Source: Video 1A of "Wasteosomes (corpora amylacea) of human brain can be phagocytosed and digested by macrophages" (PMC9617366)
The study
Wasteosomes (corpora amylacea) are granular polyglucosan bodies of the human brain that hold waste substances and are released into the cerebrospinal fluid (CSF). The authors purify them from post-mortem human ventricular CSF, add them to cultured macrophages derived from the human THP-1 cell line, and study whether and how the two interact.

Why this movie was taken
It belongs to the first set of time-lapse experiments. THP-1 macrophages carry the vital tracer CFDA-SE (green). Wasteosomes were stained beforehand with rhodamine-labelled concanavalin A (red), a lectin that binds their sugars; overlap with green looks yellow. Single panel, confocal, 40x oil objective, 37 °C with CO2. The paper states about one image every 2 min; the printed clock runs from 0 to 1200 min. A yellow arrow in the first frame points to a bright object, presumably the wasteosome to follow. No scale bar is visible in the frames shown.

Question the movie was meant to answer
Do macrophages interact with a wasteosome placed in their culture, and what becomes of the red label over time?

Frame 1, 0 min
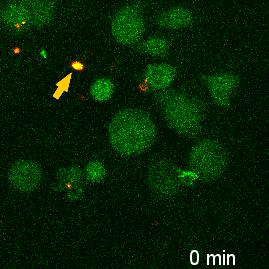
Macrophages are professional phagocytes, and here THP-1-derived cells share a dish with wasteosomes, polyglucosan bodies carrying brain waste. In macrophages generally, surface receptors, including lectins that recognise sugars, bind a particle. Actin then drives membrane around it, and the resulting phagosome fuses with lysosomes, whose acid and hydrolases attack the cargo. The experiment asks whether a wasteosome enters this pathway, and whether its concanavalin A label persists, fragments or fades. The lectin coat is itself a caveat, since it could also bind macrophage surface sugars and assist adhesion.

At the start, the macrophages look intact: cell esterases have activated CFDA-SE, which binds protein amines and fills each cell diffusely. Most are rounded, and a few are angular or elongated, suggesting partial spreading. The arrowed wasteosome, far smaller than a macrophage, lies free in a gap, with no labelled cell touching it; the nearest is a small round one. It already gives signal in both channels, so overlap alone cannot report uptake; autofluorescence, bleed-through or picked-up tracer could explain it. Smaller concanavalin A-positive particles, perhaps fragments or other wasteosomes, abut or overlie several macrophages, but one optical view cannot tell attachment from internalisation. For the arrowed body, this is the state before contact.

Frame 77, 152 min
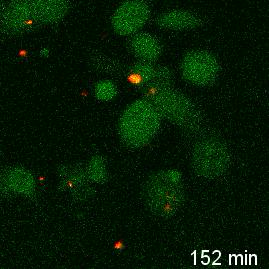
A macrophage has captured the wasteosome and drawn it to its body, the first clear interaction here. For over an hour the wasteosome stays put while the small round macrophage beside it makes no obvious response. By 76 min a faint, thin CFDA-SE-filled extension from the neighbouring macrophage cluster reaches toward it. The wasteosome then travels steadily about two cell widths to that macrophage's edge by 152 min. Nearby loose particles hardly shift, so medium flow is an unlikely cause. Probably actin pushed the extension out, surface receptors gripped the wasteosome's sugars or its lectin coat, and rearward actin flow with myosin contraction hauled it in.

Faint cytoplasm still extends beyond the wasteosome, so it may lie on or within a thin sheet; engulfment is not shown. Concanavalin A label persists as one compact body. Its overlap with the tracer channel weakens, but an uncontacted particle changes similarly, arguing for bleaching or focus rather than digestion.

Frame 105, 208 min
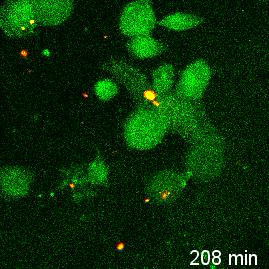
The macrophage cluster keeps hauling the wasteosome inward, so the arrival at 152 min was not the end of its journey. It moves about one small-cell width deeper, slowing towards the end, and now lies at the junction between faint, spread cytoplasm and the denser macrophages below. A smaller concanavalin A-positive particle closes the gap and sits against it by about 192 min. Loose particles outside the cluster barely move, so continued actomyosin pulling is likely, perhaps with both bodies attached to the same membrane.

The cells also rearrange: the thin cytoplasm near the capture site separates into a compact lobe and an elongated strip, and a round neighbouring macrophage elongates and leans into the cluster by 208 min. With borders blurred, I cannot assign the wasteosome to one cell or show a sealed phagosome.

Its stronger overlap with CFDA-SE is not evidence of uptake: all cells and an uncontacted particle brighten and dim together. The label remains one compact body, with no sign of digestion.

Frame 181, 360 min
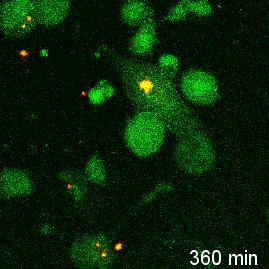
One spread macrophage now holds the wasteosome, which answers the earlier uncertainty about which cell owned it: the elongated strip and the faint cytoplasm beyond it prove continuous, forming a long cell with the wasteosome over its middle. The wasteosome barely advances now, so hauling has given way to retention. Internalisation is likely, but a sealed phagosome is not shown.

The same cell keeps collecting. The small particle against the wasteosome can no longer be resolved after about 256 min. A loose particle near the cell's tip is touched by about 284 min, and similar specks then lie beside the wasteosome, probably carried inward by actin flow or vesicle transport. By 360 min the wasteosome's edge is ragged and faint specks surround it. This could be early label dispersal, but the gathered particles or noise could look similar.

Elsewhere, another macrophage crawls with its own particles, leaving a thin cytoplasmic strand, so they are firmly attached or internal. By 360 min its edge comes up to a second, somewhat smaller concanavalin A-positive body that has lain free and still, setting up a possible second capture. From about 296 min the small round macrophage that began nearest the wasteosome breaks into lobes, suggesting apoptotic blebbing, although it never took the wasteosome.

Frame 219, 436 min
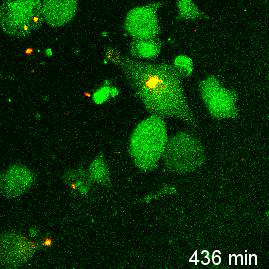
A second macrophage captures a free concanavalin A-positive body, so uptake behaviour isn't peculiar to the first cell. The crawling macrophage comes against the body at about 360–368 min. The body, motionless until then, moves with the cell from about 372 min and has been carried about two cell widths by 436 min, ending at the cell's trailing end. Receptor binding and actomyosin traction probably do this; the body stays at the cell's margin, so attachment is shown but internalisation is not.

The first macrophage keeps its wasteosome while remodelling its own body, so retention doesn't depend on a fixed cell shape. Its long trailing extension withdraws by about 400 min, and the cell broadens, then tightens into an angular body with thin tapered ends by 436 min. Probably adhesions release at one end and actomyosin pulls the cytoplasm in.

Faint concanavalin A-positive specks recur beside the wasteosome, on the side toward the cell's centre, which makes noise alone a weaker explanation. A faint labelled patch also appears at the cell's far tip from about 384 min. Label shed into vesicles would fit, but so would newly gathered particles; the main body remains bright, so digestion is not shown.

A neighbouring macrophage touches this cell, then separates by 436 min without visibly taking the wasteosome. The small lobed macrophage stays compact.

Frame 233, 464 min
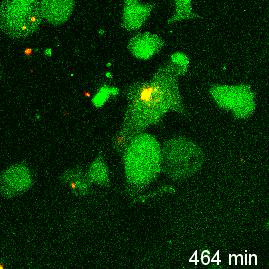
The macrophage holding the wasteosome repolarises and takes its cargo with it. By 448 min it has withdrawn the tapered tip that carried the faint labelled patch. Over the next 12 to 16 min it pushes a new process the other way, along the flank of the neighbouring macrophage, while its opposite end reaches the small round cell. The wasteosome shifts by about its own width with the cell body while loose particles stay put, which supports firm attachment or internalisation. Probably Rho-driven contraction retracts one end while Rac-driven actin assembly builds another.

A faint concanavalin A-positive patch appears at the new tip by 460–464 min, where no particle was visible before. This favours label already carried by the cell, perhaps in vesicles or on membrane, over fresh collection, though I cannot trace it there. Specks still lie beside the bright main body, so digestion remains unproven.

The crawling macrophage leaves the field, its particle following to the edge.

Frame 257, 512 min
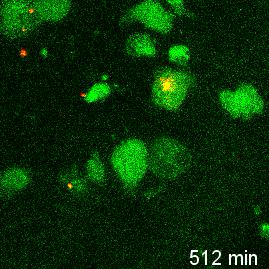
The macrophage gathers itself around its cargo, ending the polarised state it had just built. Its process along the neighbouring cell withdraws by about 496 min, it rounds up by 504 min, and by 512 min its bridge to the small round cell has narrowed to a gap, with no label visibly handed over. The wasteosome travels with the body by roughly one and a half to two of its own widths relative to loose particles, as firmly held or internal cargo would. Actomyosin contraction and adhesion release probably drive this.

Concanavalin A label in the main body dims only briefly. It stays bright to about 496 min, shrinks to a ragged remnant at 504 min and regains most of its signal within 4 to 8 min, while a separate labelled particle elsewhere holds steady. The dip coincides with rounding, so a focus change as the cell thickens fits better than lasting label loss. Specks are spread through much of the cell at 512 min. Label passing into vesicles, or wasteosome fragmentation, would fit, but previously gathered particles could look the same, so digestion is still unproven.

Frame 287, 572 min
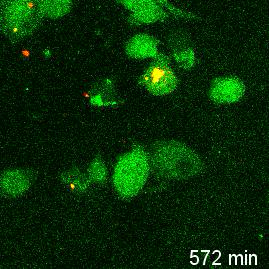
The macrophage keeps its cargo while staying mostly rounded, apart from a brief broad protrusion at 516 min that is gone again by 520 min. Concanavalin A signal in the main body is back to its earlier level by 516–520 min and fuller by about 544 min, so rounding hid some of the cargo but did not destroy it.

Separate labelled specks still surround the body. By 544 min several lie near the cell margin, and a distinct one persists there at 560–572 min, while the main deposit looks irregular. Label-bearing vesicles or wasteosome fragments would fit, but so would previously gathered particles.

The cell shifts by about a wasteosome width toward its round neighbour, carrying everything along. From about 544 min the neighbour's thin process reaches it, and faint cytoplasm bridges them by 572 min; no label visibly crosses.

Elsewhere, the small lobed macrophage that began nearest the wasteosome fails: from about 524 min its tracer fades to a faint body with one bright remnant, beside the particle at its edge. Cytoplasm leaking through a failing membrane, as in late cell death after blebbing, is the likelier reading; thin respreading is the alternative.

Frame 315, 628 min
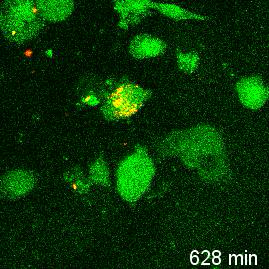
The macrophage now carries its label as many separate deposits, the strongest sign so far that the wasteosome, or at least its concanavalin A coat, is being broken up or shed. The compact body shrinks from view after 580 min and only faint specks remain from about 592 to 608 min, while the cell looks small and round. Abundant label then returns within one 4 min interval, at 612 min, while the cell is still round and before it respreads at 616 min. Neither digestion nor new uptake would do that so fast, so the rounded cell had probably lifted its cargo out of focus. Label comes back already as several clumps, and by 628 min as puncta across much of the cell around brighter clumps, so dispersal happened out of view or had started earlier. Phagosome fragmentation or label budding into vesicles would fit; lysosomal breakdown remains a guess.

Other macrophages in view gain no comparable puncta, which argues against free lectin or autofluorescence as the main source.

The round neighbour stretches against this cell until about 612–616 min, then detaches and shows no label, so transfer is not evident. The cargo-bearing macrophage then moves about one cell width, label and all, to the failing small macrophage. This may be the start of corpse clearance, but engulfment is not visible.

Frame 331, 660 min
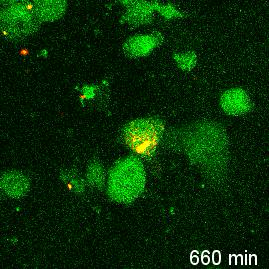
The macrophage crawls away from the failing small cell and carries its label to a larger ovoid macrophage. It covers about one cell width, mostly by 644 min, then slows as the two edges meet, while loose particles barely move. The failing cell stays behind with its blebs and its own particle, so my suggestion of corpse clearance at 628 min isn't supported.

Concanavalin A puncta stay dispersed throughout this migration and rounding, which favours stable label-bearing compartments over a passing focus effect. Yet a compact deposit stands out at the leading side by 640 min and lengthens by 656 min. Breakup is therefore incomplete, or fragments have regrouped, perhaps by phagosome fusion. The label-poor rear may hold the nucleus.

A faint speck in the cell's path is no longer visible by 640 min and may have been collected. From 648 min thin cytoplasm spreads along the ovoid neighbour's flank, but no clear label enters that neighbour.

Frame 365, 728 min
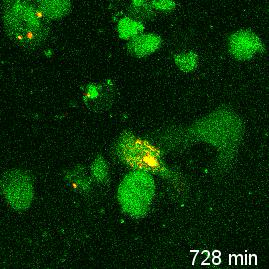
A third macrophage now captures concanavalin A-positive material, after the first cell and the crawling macrophage. The large, faint macrophage already carries two labelled particles. A third, lying free beside it, stays put until 692 min, moves about its own width to the cell's edge by 696 min, and by 728 min lies over its thin cytoplasm with the other two. A tracer-filled fragment beside it barely shifts, favouring cell-driven pulling over flow, probably receptor binding and rearward actin flow. Internalisation isn't resolved.

The original cargo-bearing macrophage stays against the ovoid macrophage as both shift together by about half a cell width. From 704 min it extends a thin process past that neighbour, so it is polarising again, with the compact deposit at the process's base. Puncta persist across its body and by 716 min many line one margin, fitting label-bearing vesicles or phagosome fragments being repositioned as the cytoskeleton reorganises. The deposit remains bright, so breakup is still partial and digestion unproven. The faint spread neighbour also extends cytoplasm toward this cell, but no label visibly crosses.

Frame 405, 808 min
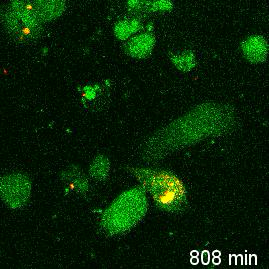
The macrophage carries its labelled cargo past the ovoid macrophage in two bursts, so a large phagocytic load doesn't stop it migrating. It elongates and advances until 752 min, nearly stalls to 792 min while a thin, faint sheet of cytoplasm probes ahead at 784 min, then moves on by 808 min, leaving a tapered tail and only a narrow link to the ovoid cell. Probably actin pushes the front while myosin contraction pulls in the rear.

The main concanavalin A deposit stays compact and bright while puncta travel with the cell, so further breakup isn't evident. By 808 min the puncta and deposit curve around a label-poor centre, perhaps the nucleus with vesicles or phagosome fragments around it; that makes my earlier placement of the nucleus at the rear uncertain.

The spread neighbour loses its curved arm and straightens, still without clear label. In the third capturing macrophage, two bright particles shift with or within the cell, supporting firm attachment or uptake.

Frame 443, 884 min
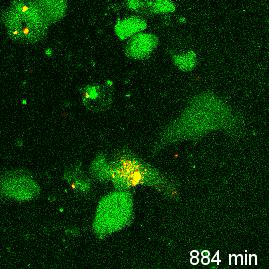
The cargo-bearing macrophage reverses its polarity and carries its load back the way it came. Its tail pulls in by 832 min and it stays mostly rounded and almost stationary to 856 min, with only a brief lobe on the old front side at 840 min, while the ovoid macrophage keeps hold through a drawn-out tip, suggesting real adhesion between them. That link breaks by about 864 min, as the cargo cell starts to move. The cargo cell then covers about one cell width by 884 min, reaches the small oval macrophage and trails a new tail where its front had been. Probably the old front contracted and a new actin-driven front formed opposite.

The main concanavalin A deposit persists, now at the tail's base, while puncta crowd toward the new front, so two cargo populations remain. A faint speck at the tail tip could be carried label or a loose particle. Neither neighbour gains clear label.

The failing cell shows a bright core inside a faint, rounded shell, favouring late membrane failure over respreading.

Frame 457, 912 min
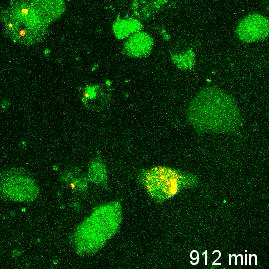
The cargo-bearing macrophage reverses again, so its last move was a brief excursion. It parts from the small oval macrophage by 888 min, and what I called its new tail widens into a broad lobe by 896 min. The body follows about one cell width by 904 min, then stops and rounds, leaving a short cone by 912 min. Probably Rac-driven actin assembly revived that end while myosin contraction pulled in the other.

The main concanavalin A deposit stays on the same side, so it goes from trailing to leading without visibly crossing the cell; polarity can evidently flip without re-sorting the cargo. It now forms an elongated clump at the margin, while puncta fill much of the body: label remains dispersed but abundant, with no sign of net loss.

The ovoid macrophage tapers toward the departing cell until 904 min, then separates without clear label. The spread neighbour also retracts its long extension and rounds.

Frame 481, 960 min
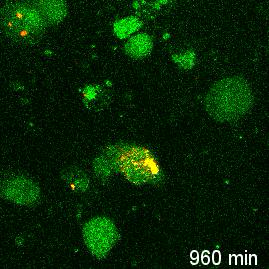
The cargo-bearing macrophage reverses polarity yet again and returns to the small oval macrophage. It draws in its old cone and rounds by 920 min, then from 928 min extends a thin process from the side opposite the main concanavalin A deposit. The process is about a cell length by 936 min; only then does the body follow, moving roughly one cell width by 960 min. Meanwhile the process broadens into faint cytoplasm that meets the oval cell. This sequence fits actin-driven protrusion and new adhesion followed by myosin contraction pulling the body forward.

The deposit now trails, again without visibly crossing the cell, supporting the idea that polarity flips around it. Puncta fill the body, but only a few faint specks enter the thin process, perhaps because vesicles or phagosome fragments lag behind or are too large for it. Label remains abundant, and none visibly enters the oval cell.

The ovoid macrophage rounds by 920 min, and the spread neighbour also rounds. The third capturing macrophage retains its three particles.

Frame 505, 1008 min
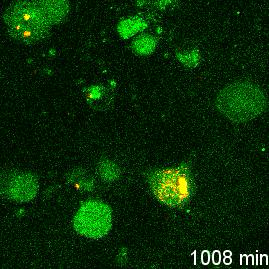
The cargo-bearing macrophage flips polarity again, repeating its back-and-forth search. Its process reaches along the small oval macrophage at 964 min and is withdrawn by 968 min, leaving the two cells side by side; the oval cell keeps its place, still unlabelled. The cargo cell tapers on the side with the main deposit by 976 min, and pushes a faint, broad protrusion beyond it by 984 min. Its body follows steadily over about one cell width, and the protrusion is largely gone by 1008 min, when a short new one starts at another angle. Probably actin assembly builds a front while myosin contraction draws the body forward.

The concanavalin A deposit leads again without crossing the cell, and lies as a bright bar along the margin. Puncta fill the rest, with a faint speck near the protrusion's tip at 992 min, so small label may enter thin cytoplasm. Label shows no net loss.

The ovoid macrophage rounds and drifts nearer its small neighbours, without label. The third capturing macrophage keeps its three particles.

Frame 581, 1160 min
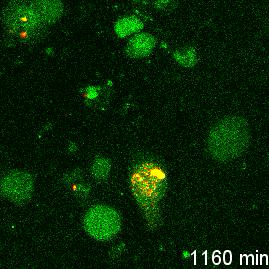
The cargo-bearing macrophage keeps repolarising but now makes little net progress, while still retaining its load. From 1016 min it extends thin cytoplasm from two ends, returns about half a cell width toward the small oval macrophage it left earlier, and touches it by about 1028–1032 min. It rounds up by 1056 min and spreads by 1112 min. A faint process extends from one end at 1120–1136 min, but from 1144 min the opposite end tapers, and by 1160 min it is long. Probably Rac-driven protrusion and myosin contraction keep switching ends without one front becoming stable.

The main concanavalin A deposit condenses from a bar to a compact oval and stays at the same flank as the ends swap. Puncta crowd the cell body, but small label does enter thin cytoplasm: bright specks reach both processes at 1020–1028 min, one of them beside the oval macrophage, and a few lie in the base of the taper at 1160 min. This fits vesicles or small fragments riding into protrusions while the large deposit stays behind. No lasting label appears in the oval cell. About 1,000 min after capture, label remains abundant, so complete degradation or expulsion isn't shown.

The spread neighbour, still unlabelled, migrates about one cell width, elongating, then rounding. The third capturing macrophage's third particle fades by 1160 min, possibly through focus.

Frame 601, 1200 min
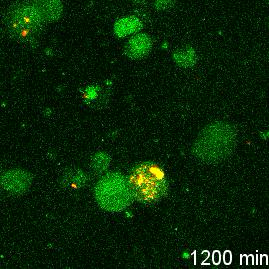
The cargo-bearing macrophage gives up its polarity once more, and the ovoid macrophage, its long-time contact until about 864 min, crawls back to it. The taper shortens from 1168 min and is gone by about 1184 min, leaving the cell round and almost stationary, probably through actomyosin contraction. The ovoid cell bulges toward it at 1176 min and advances nearly one cell width with faint cytoplasm trailing behind; the two touch by 1184 min and are pressed together by 1200 min. Chance contact or attraction would both fit. No label visibly crosses.

The main concanavalin A deposit stays at the same margin and puncta fill the rest, so rounding doesn't always hide the cargo. The third capturing macrophage's third particle reappears, so its loss at 1160 min was probably focus.

The movie therefore ends with capture and lasting retention of the label, as one large deposit plus many puncta. Uptake with partial breakup or surface erosion into vesicles is likely, but a sealed phagosome and lysosomal digestion remain unshown, and no transfer to another cell was seen.

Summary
THP-1 macrophages capture particles with surface receptors and actin-driven membrane; phagocytosed cargo normally goes on to lysosomes. Here the arrowed wasteosome lies free at 0 min. A thin extension reaches toward it by 76 min, it starts moving at about 92 min, and it is drawn to the macrophage cluster by 152 min and deeper by 208 min, while loose particles barely move. By 360 min one spread macrophage clearly holds it, and small concanavalin A-positive specks lie nearby. Losses of label at 504 and 584–608 min coincide with rounding and reverse within minutes, so they were probably focus changes. From 612–628 min label appears as many separate deposits and puncta; one larger deposit stands out beside puncta at 660, 912 and 1200 min. Meanwhile the macrophage migrates, rounds and repeatedly reverses polarity, probably by alternating actin protrusion and myosin contraction, without visibly dropping its main load. It is not the only collector: a crawling macrophage picks up a second free body at about 360–372 min and carries it out of view, and a third macrophage gathers a free particle at 696 min. At 1200 min the cargo-bearing cell is round and pressed against the unlabelled ovoid macrophage.

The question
The movie answers the question partly. Interaction is clear: a macrophage captures the wasteosome (76–208 min), keeps it (360–436 min) and carries it for hours. This movie's single optical view makes internalisation likely. The companion three-dimensional view (Video 1B), which appears to show the same two cells after the recording, strengthens this: the large oval deposit and the puncta stay within the cell's outline as it turns, puncta run through its depth, and another compact deposit sits at its rim. A sealed phagosome still needs a membrane marker. The label goes from one compact body (0 min) to a deposit plus dispersed puncta (628–1200 min), without lasting loss or visible transfer. Partial breakup, surface erosion, or shedding of the lectin coat into vesicles would fit, and collected particles could contribute. Because concanavalin A was tracked, not polyglucosan, digestion is not shown. Other work reports that macrophages can phagocytose these bodies in vitro (PMC8273382).

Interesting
1. The main deposit at 1200 min is no smaller in view than the wasteosome at 0 min, yet many puncta have been added. Free lectin or lysosomal autofluorescence is an unlikely main source, because label covers roughly 40–55% of this cell when it stands alone and only about 1–3% of nearby macrophages without cargo. In the companion Video 2A, macrophages touching a wasteosome too large to swallow also fill with puncta while its diameter hardly changes, so puncta can come from surface erosion without whole-body breakup. Label spots also appear in a macrophage after contact in Video 3B, where the wasteosome carries the AF555-NHS dye instead, so shed lectin cannot be the whole explanation across these experiments. Confidence is moderate, given saturation and focus. A covalent polyglucosan label with lysosome markers would test digestion.

2. From 884 to 1008 min polarity flips while the deposit keeps its side, switching between leading and trailing, whereas small specks do enter new processes (1020–1028 min). Large cargo may be anchored, with fronts forming independently of it. The observation is fairly secure, the mechanism speculative. Nuclear, centrosome and actin markers, with microtubule disruption, would test it.

3. The small round macrophage starts nearest the wasteosome but never takes it, becomes lobed from about 296 min and loses tracer from about 524 min; a neighbouring macrophage captures the wasteosome instead. Phagocytic competence may vary, or this cell may already have been dying. Confidence is low, from one cell. Annexin V, a viability dye and receptor staining, scored over many encounters, would separate these.

